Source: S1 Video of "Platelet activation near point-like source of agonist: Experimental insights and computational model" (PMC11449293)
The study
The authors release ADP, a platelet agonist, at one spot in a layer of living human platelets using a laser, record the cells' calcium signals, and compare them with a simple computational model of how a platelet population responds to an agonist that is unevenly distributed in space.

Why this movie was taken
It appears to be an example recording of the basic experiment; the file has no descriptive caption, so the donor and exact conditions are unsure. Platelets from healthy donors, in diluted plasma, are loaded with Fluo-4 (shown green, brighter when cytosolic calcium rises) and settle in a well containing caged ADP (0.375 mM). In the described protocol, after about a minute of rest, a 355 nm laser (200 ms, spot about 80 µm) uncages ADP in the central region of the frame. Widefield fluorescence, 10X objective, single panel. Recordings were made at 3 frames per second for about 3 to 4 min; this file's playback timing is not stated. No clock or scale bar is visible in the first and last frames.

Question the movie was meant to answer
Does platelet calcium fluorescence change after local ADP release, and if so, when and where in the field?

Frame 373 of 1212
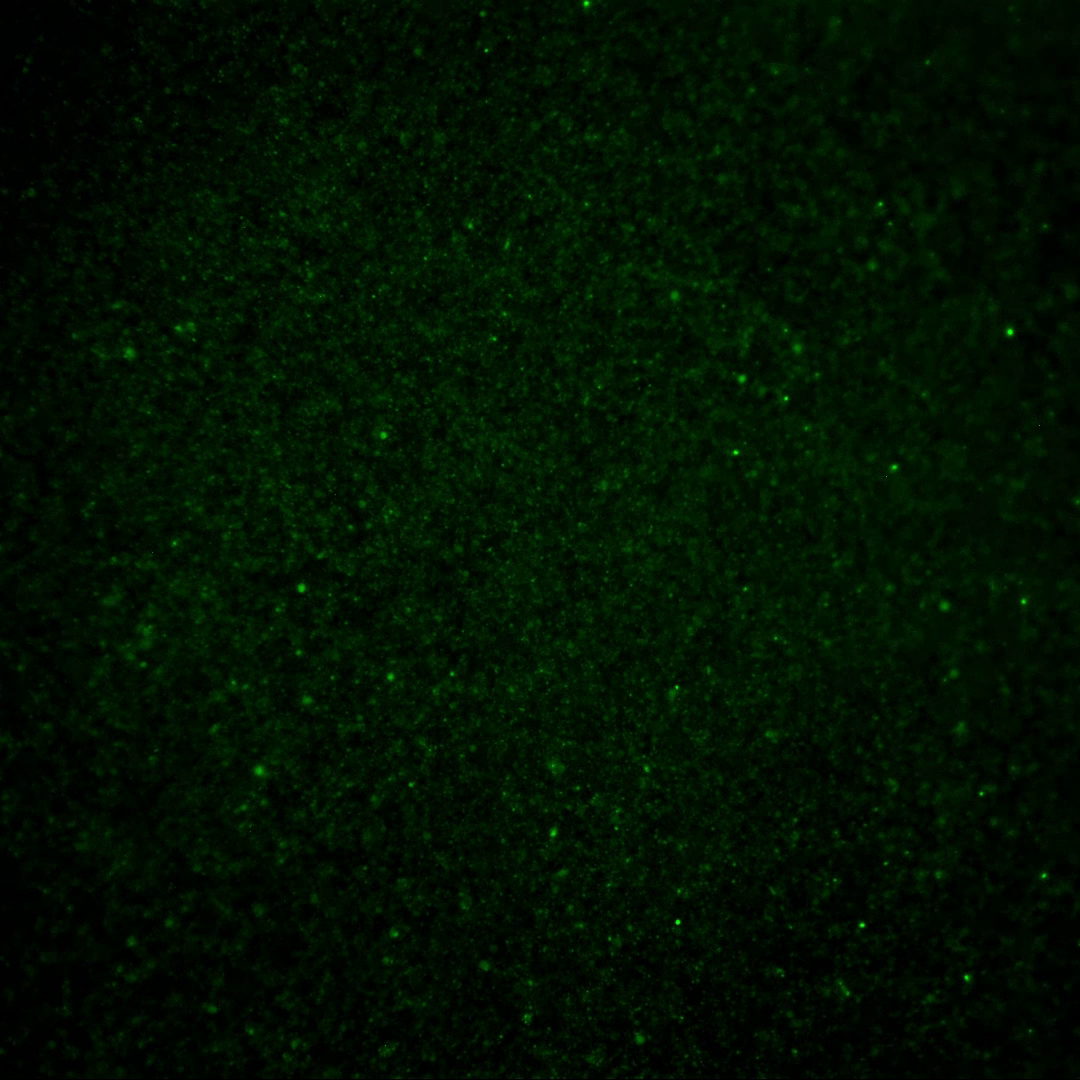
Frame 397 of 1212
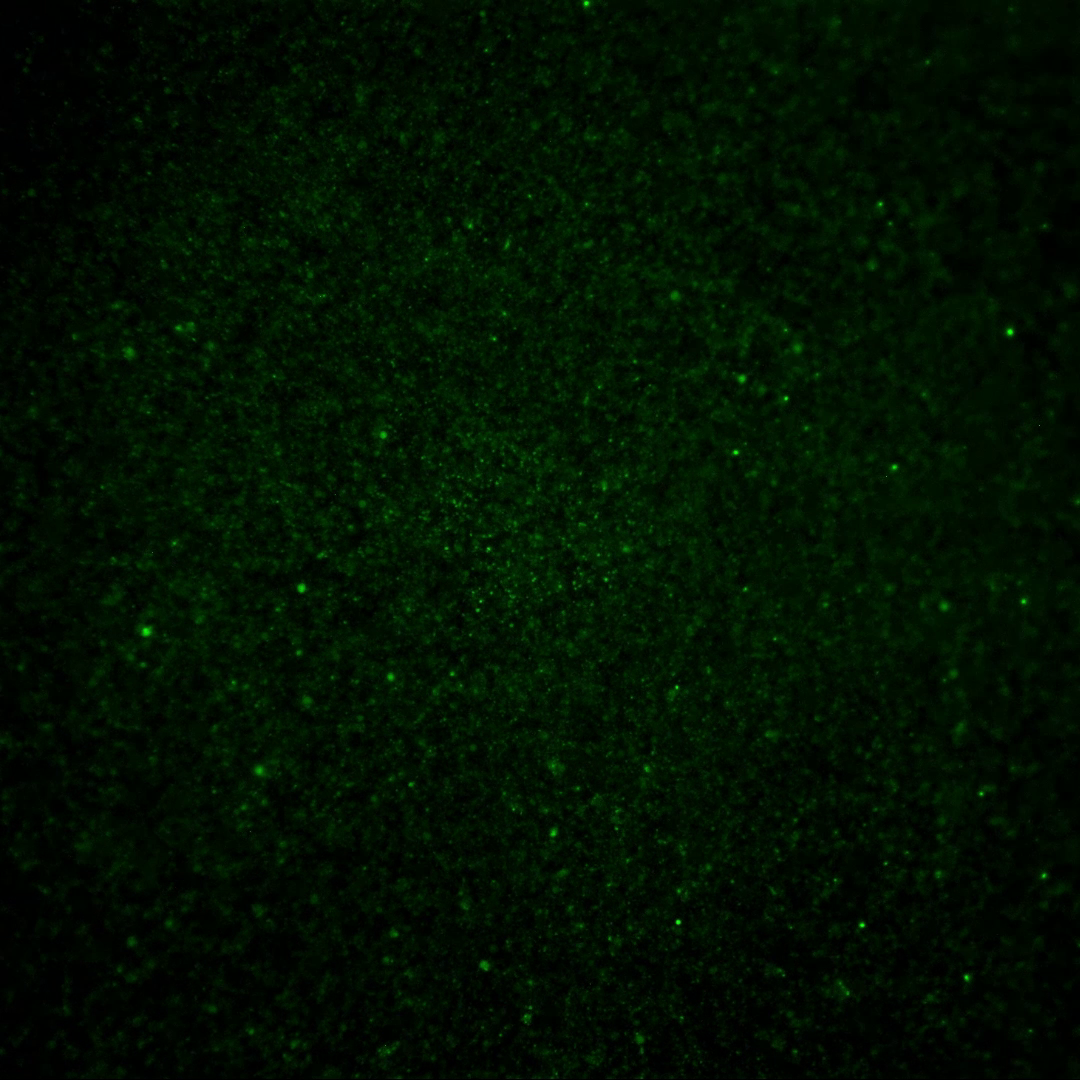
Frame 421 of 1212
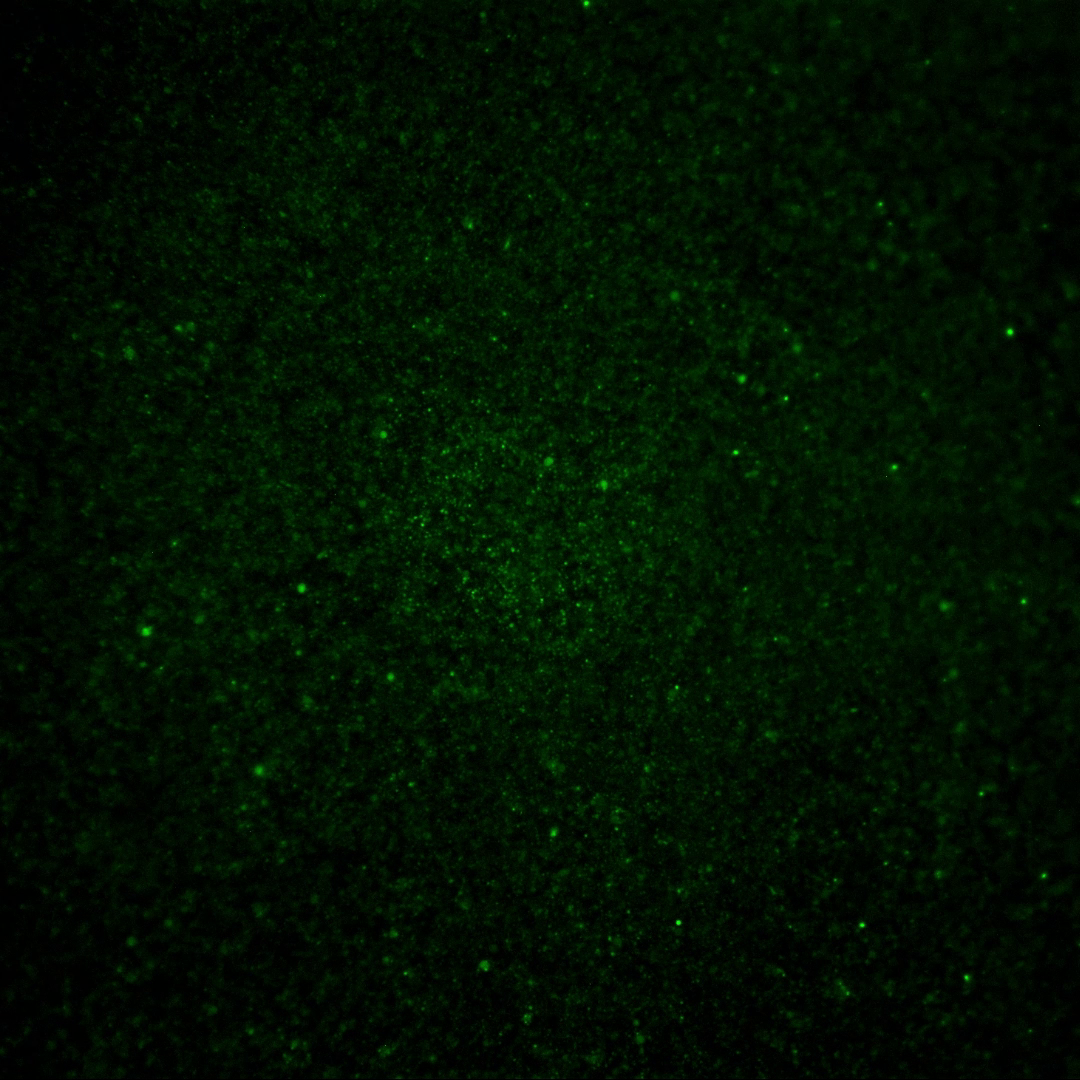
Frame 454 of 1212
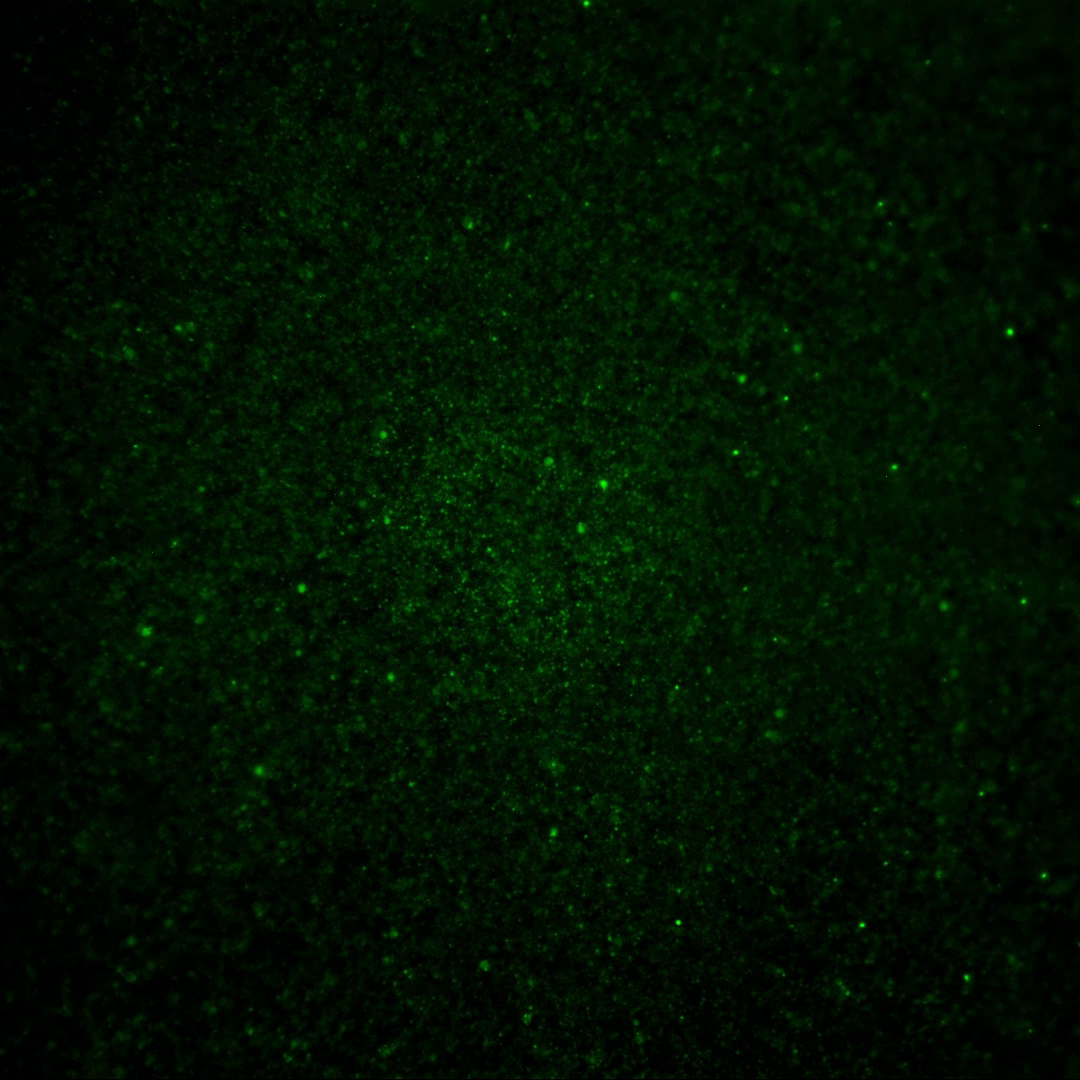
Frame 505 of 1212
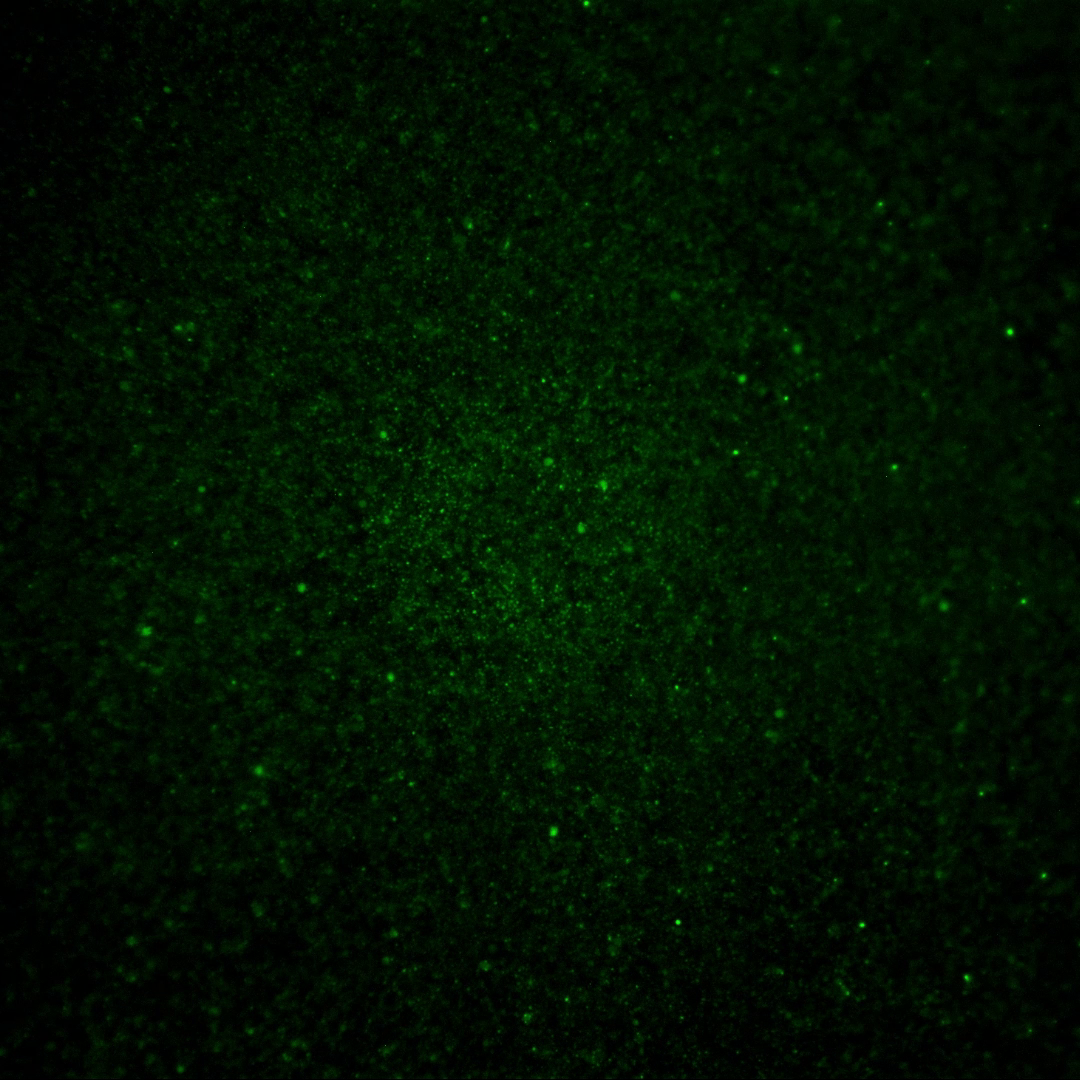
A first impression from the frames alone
The response edge slows like diffusion but may travel too fast for simple ADP spread. From the frames and notes, the half-height edge moves from about 1.3 flash-lengths (frame 412) to 4.2 (frame 496), with equal steps taking about 12, 18, 24 and 30 frames, so distance squared grows roughly linearly. If one flash-length is about 80 µm and playback is about 6 frames per second, the slope is near 7,000 µm²/s. Dividing by four gives about 1,800 µm²/s, several times the few hundred expected for ADP. Inference: a strong source and a low P2Y1 threshold would push a threshold contour out faster than the 4Dt scale. ADP freed in the light halo, convection or modest secretion could also add speed while keeping the square-root form. So diffusive slowing alone does not rule out an amplified front.

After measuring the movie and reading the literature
Apparent fast platelet wave rests on wrong scale
In one movie, platelets near a spot of freed ADP responded first and farther ones later, and once the assumed scale is corrected the spread is no faster than ordinary ADP diffusion plus cell-to-cell trigger levels and delays can give, although the movie alone cannot exclude a weak relay between cells.

When ADP is freed in a resting platelet layer, cells near the spot raise their calcium first and those farther out follow. In this one movie, onsets exceed a matched pre-flash window out to 240 px (for example 191 against 70 at 120-180 px) and not beyond (114 against 111 at 240-300 px). The first reader saw the spread correctly but argued that it outran ADP. That depended on one flash-length being 80 um.

What could not be tested comes first. No apyrase, secretion block or tracer experiment exists, and there is no second movie. Cause is therefore inferred.

The clock is sound: each exposure is held for six file frames, and one second per exposure matches the paper's minute of rest and 3-4 min length. The authors' first recordings ran at 1 frame/s. The ruler is not. The flash is about 57 by 33 px. The paper's scale bar and sensor size give 0.72 um/px, at most about 0.97, so it is roughly 41 um long, at most 55. Arrival times then give slope/4 of about 520 um2/s (940 at the upper bound), not 1,800. Distance is as straight against time as its square is, and the half-height edge halts near 155 px.

Even 520 is not a diffusion coefficient. Cells fire when a threshold is crossed, and a strong source pushes that contour ahead of 4Dt. A model with the literature D of 257 and no feedback produces an apparent 510. With threshold and latency free it fits 953 onsets in 210 bins (deviance 204), and at 0.72 um/px the likelihood peaks at 257. Halo-only activation is about 23 log units worse.

Several results cut the other way. Published latencies fit worse at 0.72 um/px, and published thresholds fit poorly at either scale. At 0.97 um/px the preferred D is about 450. Faint distant rings rise before the model. A constant-speed front ties with diffusion overall, and does slightly better in three of four quadrants. So the movie does not exclude a weak relay; it simply does not require one. A self-sustaining wave is unlikely because the edge stalls and the responder excess runs out.

The source paper already attributes the spread to diffusion, admits early distant responses and omits feedback. Its authors hoped for a self-sustaining wave and report no evidence of one. Nucleotide diffusion without regeneration is also known in astrocytes. The excess speed came mainly from a scale error.

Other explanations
1. Secretion relay / constant-speed front (~12%): NOT excluded by shape. At 0.72 it ties (11.4 um/s, -625.3 vs -625.5); at 0.97 it is worse than free-D diffusion (-622.6 vs -627.6) but close to fixed D = 257 (-621.2). By quadrant at 0.72, diffusion at fixed D is better in 1 of 4 (by 2.3 units) and a front with free speed in 3 of 4 (by 2.8, 0.5, 0.5; the 2.8 case needs a 19.5 s latency). No quadrant is decisive. Against a self-sustaining wave: the half-height edge stalls, amplitude falls with radius, there is no onset excess beyond 240 px in 27 s, and the authors report no evidence of autocrine activation. A weak, dying relay remains possible.
2. ADP freed instantly in the light halo without travel (~5% as an important contributor): the halo is real (50 grey at ~37 px, 18 at ~97, 5 at ~217), but a no-travel model is ~23 log units worse (-602.0). Excluded as sole cause only.
3. Convection (~3%): the zone stays centred within ~10 px from 8 to 34 s; radial stirring not measured.
4. Scattered or defocused central light making distant rings look early (~2%, mainly a measurement issue): punctate signal is weak there, but it does not explain the slightly early single cells.
5. Other artefacts: repeated exposures were handled; only 7 flash pixels reach 250 or more; compression and baseline decline affect faint rings.

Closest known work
Nearest, opened: PMC11449293 (source): same experiment, same diffusion-threshold-latency explanation, and it already notes early distant responses. Left as new: only the re-measured edge, scale bound and single-cell fit for this one movie; no new biology.
PMC5640625 (opened, passages): distal astrocyte calcium waves by passive ATP diffusion without regenerative release (~9 um/s); different cells, mechanical trigger, continuous ATP source.
PMC9586480 (opened, passages): plant wound glutamate/calcium front, r proportional to t^0.49, read as diffusion; different organism and ligand.
PMC5553643 (opened, passages): microglial waves at ~10.4 um/s blocked by apyrase and involving ADP; mechanical trigger, cell-released nucleotides; shows a similar speed can need released nucleotides.
PMC13004377 (opening of abstract only, not opened): thrombus model with dense-granule release and ADP activation.
No platelet paper showing an amplified ADP front from a point source was found in my searches (PMC titles and abstracts only).

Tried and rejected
Instantaneous half-height edge as a front tracker (stalls near 155 px). Halo-only activation (~23 log units worse). D = 1800 um2/s (20 units worse than 257 at 0.72; 17 worse than the best D at 0.97). Deviances printed for fixed D in a check used the wrong D and were replaced in a check. Published thresholds and latencies taken unchanged do not fit, so I dropped any claim that the paper's exact parameters reproduce this movie. Fixed optical features did not settle 0.72 vs 0.97 um/px. For a single-threshold contour at D = 257, the reader's 7,000 um2/s needs a ~0.7 nM threshold from 15 uM; the measured slopes need 55-107 nM at 0.72 or 6-21 nM at 0.97, the latter low.

